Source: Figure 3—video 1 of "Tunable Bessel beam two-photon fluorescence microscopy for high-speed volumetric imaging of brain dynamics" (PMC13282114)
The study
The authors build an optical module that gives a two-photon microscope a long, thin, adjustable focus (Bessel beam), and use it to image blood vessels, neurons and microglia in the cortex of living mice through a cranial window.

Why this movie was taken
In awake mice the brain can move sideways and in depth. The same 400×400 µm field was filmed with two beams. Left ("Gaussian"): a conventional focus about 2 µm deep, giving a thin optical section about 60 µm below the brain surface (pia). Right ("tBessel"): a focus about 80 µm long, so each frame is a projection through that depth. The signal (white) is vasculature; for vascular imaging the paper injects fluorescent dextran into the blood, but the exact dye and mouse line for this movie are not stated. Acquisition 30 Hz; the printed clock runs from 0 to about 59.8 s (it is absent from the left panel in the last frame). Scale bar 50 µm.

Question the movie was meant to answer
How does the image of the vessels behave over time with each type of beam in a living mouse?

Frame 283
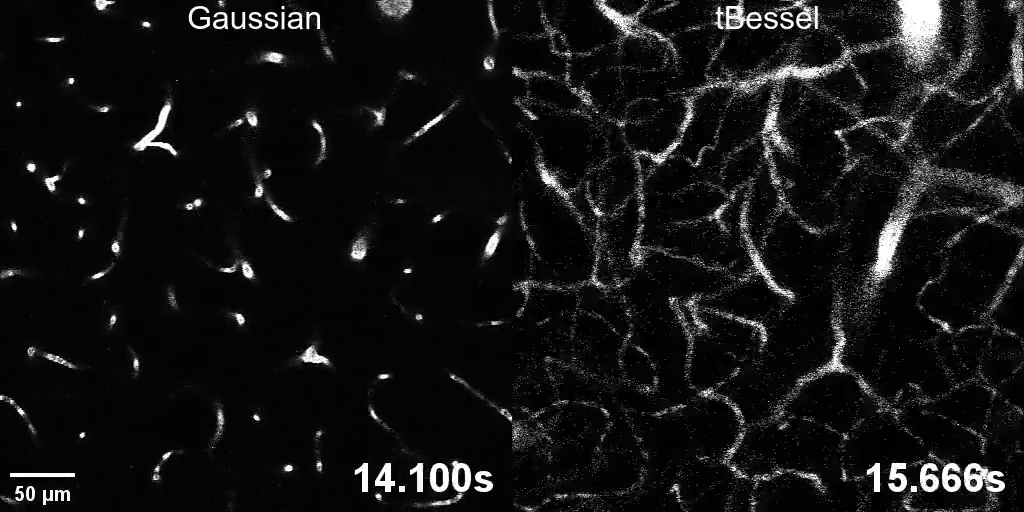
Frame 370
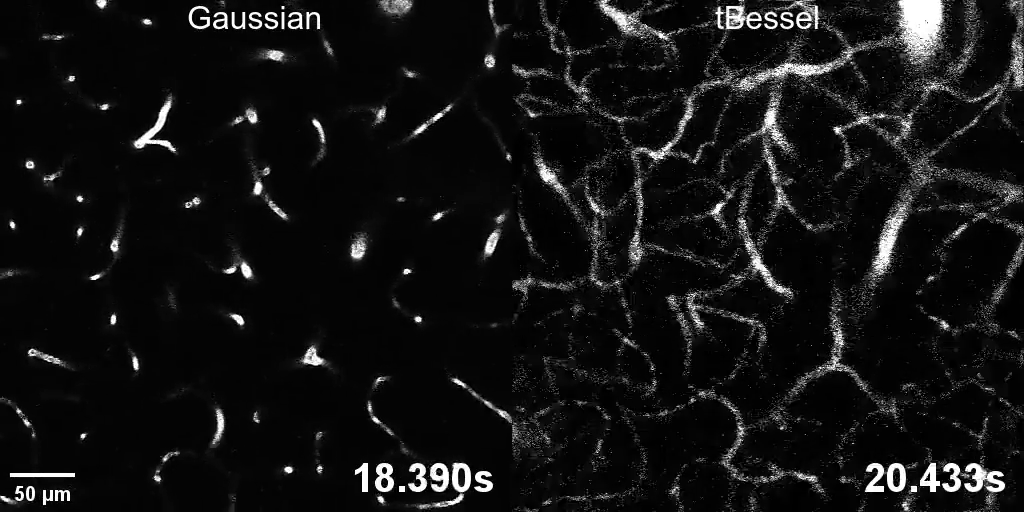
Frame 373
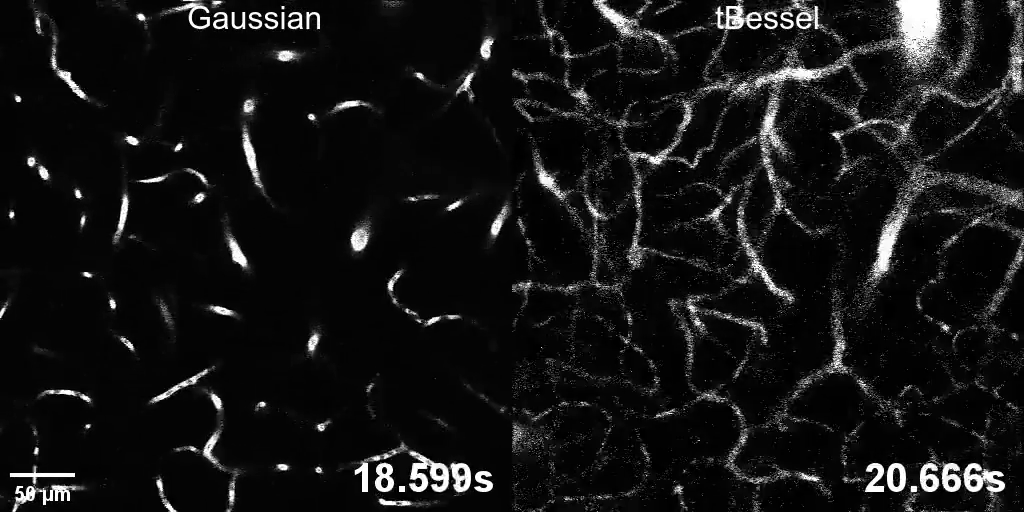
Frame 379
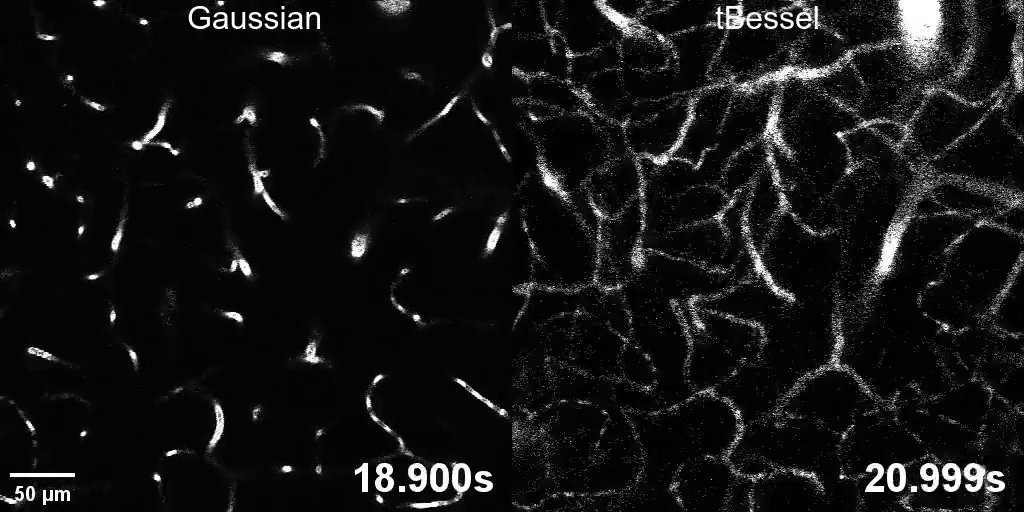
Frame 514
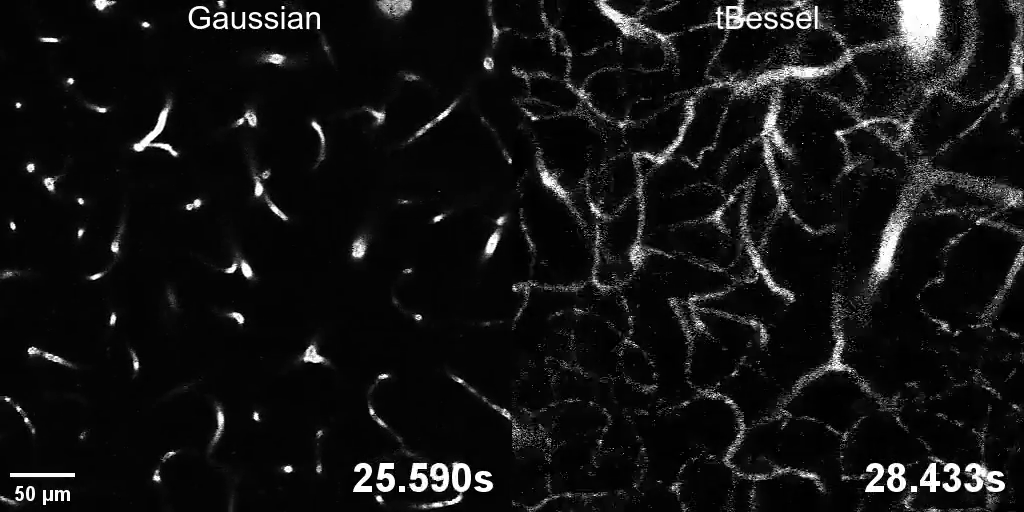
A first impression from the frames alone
Arteriolar dilations may follow small body movements instead of being free-running vasomotion. Seen, from my notes on the right-hand clock: the projection is jolted sideways at about 11.3, 20.4 and 36.3-37.1 s. The wide vessel then reaches a wide phase near 16, 25 and 40 s, about 3-5 s after each jolt. Established: in awake mice, fidgets and locomotion evoke cortical arteriole dilation over seconds. Inference: part of the rhythm I called spontaneous vasomotion may be movement-evoked hyperaemia, with the projection's own jitter serving as a behaviour marker. Peaks near 30, 45 and 57 s have no jolt that I recorded, so a spontaneous rhythm or a chance match is still possible.

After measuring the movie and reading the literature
Brain arterioles sometimes widen after brief image jolts
In a mouse brain movie a branching vessel reached a wide phase about 3-5 seconds after four of six sudden shifts of the image, but it also widened three times with no clear shift, so a link with body movement (already well known from other studies) is possible but not shown here.

Arterioles in awake mouse cortex widen with even small movements, so a recording without a behaviour record can look like a free-running rhythm. The reader suspected this here, using jolts of the image as a stand-in for movement. The decisive test, a body video or arousal record, does not exist for this movie, and the whole-trace statistics do not support the claim.

What is seen: four of six jolt bursts are followed by a diameter peak 3.3-4.6 s later. One, the restless first 4 s, is not, and one comes too near the end to judge. Four of seven peaks after 4.5 s follow a clear jolt; those at 30.7, 44.9 and 56.5 s do not. The reader's three cases are confirmed, though the third dilation is small (4.6%). The wide vessel and its branch swing together (r about 0.9), three other vessels follow, and a capillary and a mid vessel do not.

Statistics for: +12.5% at 4 s after the four jolts, larger than at any circular shift, but with events and lag chosen after looking. The reader's three jolts give p 0.032 and 0.019. Against: a graded response model gives p 0.07-0.13 and cross-correlation p 0.15-0.71. The vessel was 7.9% wider 2 s before the jolts (p 0.008), so jolts sit near troughs of a cycle. That fits coincidence with vasomotion, or an arousal change causing constriction, movement and dilation in turn.

A second movie helps a little. In Figure 2-video 1, three of three jolt onsets go with the three largest dilations (r 0.55 at +1.6 s, p 0.014). But one jolt is tiny, segments were chosen for varying, a fixed 4 s test failed, and in the main movie the correlation at 1.6 s is negative. Figure 3-video 2 has no jolts, yet one vessel varies by 10.9%.

I put movement or arousal contributing to some dilations at about 0.5, chance alignment with vasomotion at 0.35 and artefact at 0.15. Cause, vessel type and the meaning of the jolts are untested, and nothing is claimed beyond these two movies.

The figures showing this experiment compare motion artefacts and plot no diameters. The idea is already in print: a review states that short movements drive much of the spontaneous signal and may be mistaken for vasomotion, and Bessel imaging has linked vessel size to pupil-indexed arousal. Only the jitter marker is left as new, and it is unvalidated.

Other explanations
1. Free-running vasomotion with jolts near its troughs by chance: about 0.35. FOR: 3 of 7 peaks unaccompanied; whole-trace p 0.07-0.71; vessel variation without jolts in Figure 3-video 2; narrowing before jolts. AGAINST: rise tests for several jolt sets (p 0.010-0.019 or below) and the repeat, all with few events.
2. Arousal change causing constriction, movement and then dilation: a variant inside the 0.5, not separable from movement-evoked dilation. FOR: 7.9% wider 2 s before jolts (p 0.008); two dilations in Figure 2-video 1 begin at or slightly before the detected jolt. AGAINST: nothing decisive; no arousal measure exists.
3. Motion, focus or brightness artefact in width: about 0.15. FOR: width and brightness rise together, brightness ramps over the first 10 s, and the Gaussian cross-section gave no independent confirmation (r 0.20, p 0.19). AGAINST: peaks come seconds after registration settles, two vessels in the same frames do not follow, widths are normalised to each profile's peak, and brightness rising with diameter is expected for a Bessel projection.

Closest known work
Nearest: PMC8802326 (opened), a review and how-to for awake neurovascular work. Same: fidgets drive much of the spontaneous haemodynamic signal, a re-analysis of 'vasomotion' signals found a large body-motion component, and unmonitored short movements may be misread as noise or vasomotion. That is the reader's interpretation. Differs: behaviour is measured directly. Left as new: only the use of image jitter in a Bessel projection as the marker, which is untested against real behaviour.
PMC7556878 (opened in excerpts): locomotion-evoked arterial dilation, 17.4% in vehicle controls. Differs: treadmill locomotion, many animals.
PMC7693336 (opened in excerpts): awake Bessel two-photon, dilatory oscillations near 0.1 Hz, vessels correlated with pupil size. Differs: pupil, not image displacement.
PMC7758068 (abstract only): sleep and arousal effects on arteriole diameter in head-fixed mice.

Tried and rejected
Gaussian panel as a simultaneous movement record: bursts coincide by file frame in 6 of 8 (p 0.026) and onsets in 5 of 8 (p 0.038), but frame-wise correlation gives p 0.19, the Gaussian plane cannot be decoded from the Bessel image (r -0.20, against 0.89 for the positive control), and the printed clocks differ; simultaneity unproven. Gaussian vessel area against Bessel width: r 0.20, p 0.19. In Figure 2-video 1 most first-pass width lines failed and were re-placed on vessels that varied; artD still failed. The 'vein' label there rests on size and flatness, so its role as a control is partly circular, and vein width correlates at r -0.49 at -3.2 s. The visual-stimulation part was not tested. No phase-randomised surrogate or correction across event sets was run.

